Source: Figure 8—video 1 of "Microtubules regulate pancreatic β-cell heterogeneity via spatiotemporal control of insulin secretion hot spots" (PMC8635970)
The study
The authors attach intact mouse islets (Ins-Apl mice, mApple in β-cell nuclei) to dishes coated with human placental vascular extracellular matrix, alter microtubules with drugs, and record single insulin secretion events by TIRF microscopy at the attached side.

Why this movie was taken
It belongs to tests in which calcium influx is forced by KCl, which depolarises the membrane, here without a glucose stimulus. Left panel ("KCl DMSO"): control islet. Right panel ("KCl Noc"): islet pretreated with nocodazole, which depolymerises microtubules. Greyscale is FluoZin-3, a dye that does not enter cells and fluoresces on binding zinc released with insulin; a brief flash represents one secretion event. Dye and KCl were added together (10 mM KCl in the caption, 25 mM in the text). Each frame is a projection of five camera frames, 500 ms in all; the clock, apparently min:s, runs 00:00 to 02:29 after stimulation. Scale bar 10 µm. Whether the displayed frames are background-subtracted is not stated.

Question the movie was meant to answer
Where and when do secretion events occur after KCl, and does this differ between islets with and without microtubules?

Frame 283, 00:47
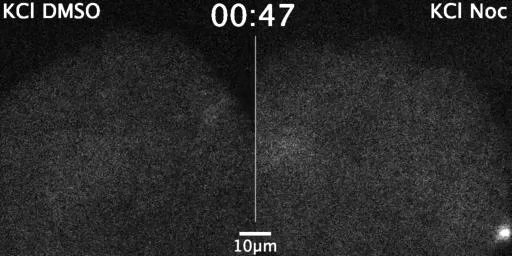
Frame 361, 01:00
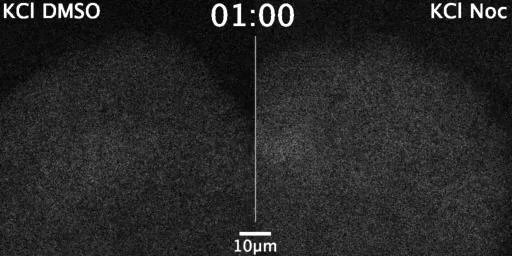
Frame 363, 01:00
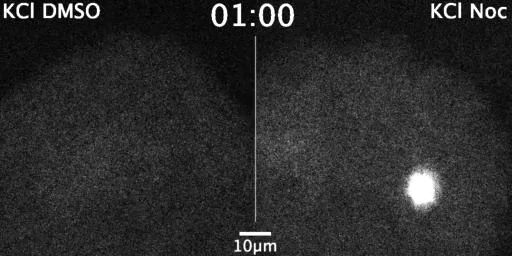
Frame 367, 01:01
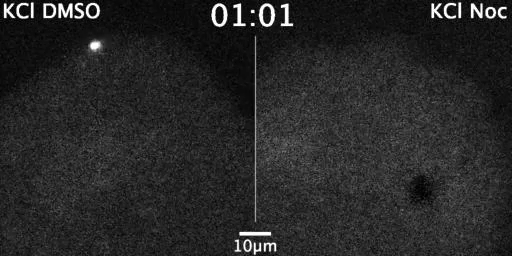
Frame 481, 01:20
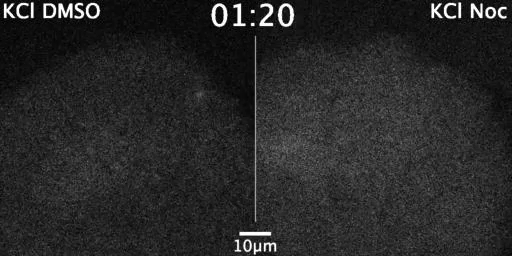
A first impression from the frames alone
A cell-sized zinc burst leaves a dark footprint that is smaller and off-centre. Seen: one sudden saturated FluoZin-3 burst, core about 9 by 11 µm, is replaced one or two images later by a dark patch. My estimate from the contact sheet is that the patch is only about 7 µm wide and its centre is shifted about 3 µm sideways. Inference: if an earlier image is being subtracted, a burst that only faded in place should leave a centred hole. The offset suggests that zinc lingered or was re-released on one side, or that the source moved, as in sequential granule-to-granule fusion, drainage along a cleft between cells, or a one-sided membrane rupture. The notes treated the burst as symmetric.

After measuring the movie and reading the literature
Dark spot after zinc burst is subtraction shadow
The dark patch left by one very bright zinc burst is centred about 0.3 µm from the burst, not 3 µm to one side, and is the shadow expected when each picture has the previous one subtracted from it.

The proposal was that one very large zinc burst in the nocodazole-treated islet left a dark footprint that was smaller than the burst and about 3 µm off centre, as if zinc lingered on one side or the source moved.

The burst and the patch are in the file. Frames 363 and 365 are one duplicated image; the next distinct image, 367, holds the patch, which fades by 373. The displacement is not there. The two fitted centres differ by about 1 px, 0.3 µm, mostly vertical, with a resampled error near 0.5 px per axis. The same fit recovers holes injected at known shifts, returning 9.18 px for a 9 px, or 3 µm, displacement. The formal fit error is smaller than the offset, so a real 0.3 µm asymmetry is not excluded. The 3 µm estimate was probably clerical: the images sit in different columns of a sheet with a 504 px pitch, and assuming 500 px creates a 9 px shift (inference).

The patch is indeed smaller than the saturated disc, ratio 0.70, although fits that allow for clipping give similar widths.

The patch is darker than the empty area beside the islet, which fading alone could not produce. The Methods say each image was subtracted from the previous one and five-image maximum projections were made; the protocol figure shows the same steps. After a burst, a pixel goes dark only where signal fell in all five differences. Stationary simulated sources give centred holes with size ratios of 0.58-0.83, and moving ones give shifts of 6-15 px.

Some results do not fit neatly. Simulated stationary holes are shallower than the real one (18-29 against at least 43 grey levels), and an earlier unclipped simulation made wider holes in two of three settings. Across three movies, a dark spot follows 46 of 105 large bursts and precedes 9 of 105, in both DMSO (10 of 28) and nocodazole (36 of 77) panels; 59 of 105 leave none that I could detect. Seven of 52 spots in a cruder count lay more than 2 µm off: of three I could picture, two were merged flashes and one an earlier shadow; four are unresolved.

What is seen is the position of this one patch and the timing of dark spots after bursts. The mechanism is inferred from the Methods, since raw frames are unavailable, and the cause of the burst is untested. Fig 8 and its supplement plot events and counts, not shapes. Consecutive-frame subtraction (PMC4452347) and sequential fusion in beta cells (PMC11795275) are both in print. Nothing new remains.

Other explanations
1. Lingering or drained zinc, moving source or sequential fusion with a 3 µm shift. For: faint outer contour of the burst is slightly asymmetric (centroid moves 1-1.6 px from the +30 to the +190 level). Against: measured offset about 1 px; a moving source would give 6-15 px in simulation. Under 0.02.
2. A small real asymmetry, about 0.3 µm. For: formal fit error 0.19 px on a 0.99 px vertical offset. Against: resampled error 0.5 px; clipping and projection can cause it. Cannot tell.
3. Stage drift. Registration gave zero, but the field has little texture, so this is weak. Little shift remains to explain.
4. Real local loss of fluorescence. Against: darker than off-islet background and gone within about 1 s. About 0.03.
5. What made the burst (bright release near the glass, several granules, rupture): cannot tell from a clipped image. Other movies have detections of similar or larger area (up to 1794 versus 1504 px), some merged flashes.

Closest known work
PMC8635970 (source, opened): its own processing accounts for the dark patch; it does not describe it. PMC4452347 (opened by keyword): finds GLUT4 vesicle fusion by subtracting consecutive TIRF frames; same operation, bright onset only in the passages read. PMC11795275 (opened by keyword): compound and sequential granule fusion in human beta cells by TIRF; the biology first proposed is known, and nothing here shows it for this burst. Nothing is left as new.

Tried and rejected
Threshold centroids at five burst levels and ten dark settings, fits with and without clipping, noise resampling, registration: none gives more than about 2.5 px. Small events rarely leave a shadow: mean next image -3.3 grey (error 1.5) for isolated events in the main movie, -4.3 and -5.8 (error 1.0) in Fig 8 videos 2 and 3, about zero in the subsampled Fig 2 movies. The dark-spot count depends on the baseline: 7, 16 and 29 in a check, 14 and 26 in a check. Dark spots before bursts in video 3 (7 of 47) show that some detections are noise or shadows of earlier flashes. Late dips in the main movie near x 284-306, y 138-149 lie away from bursts and were set aside. One script ran out of memory.

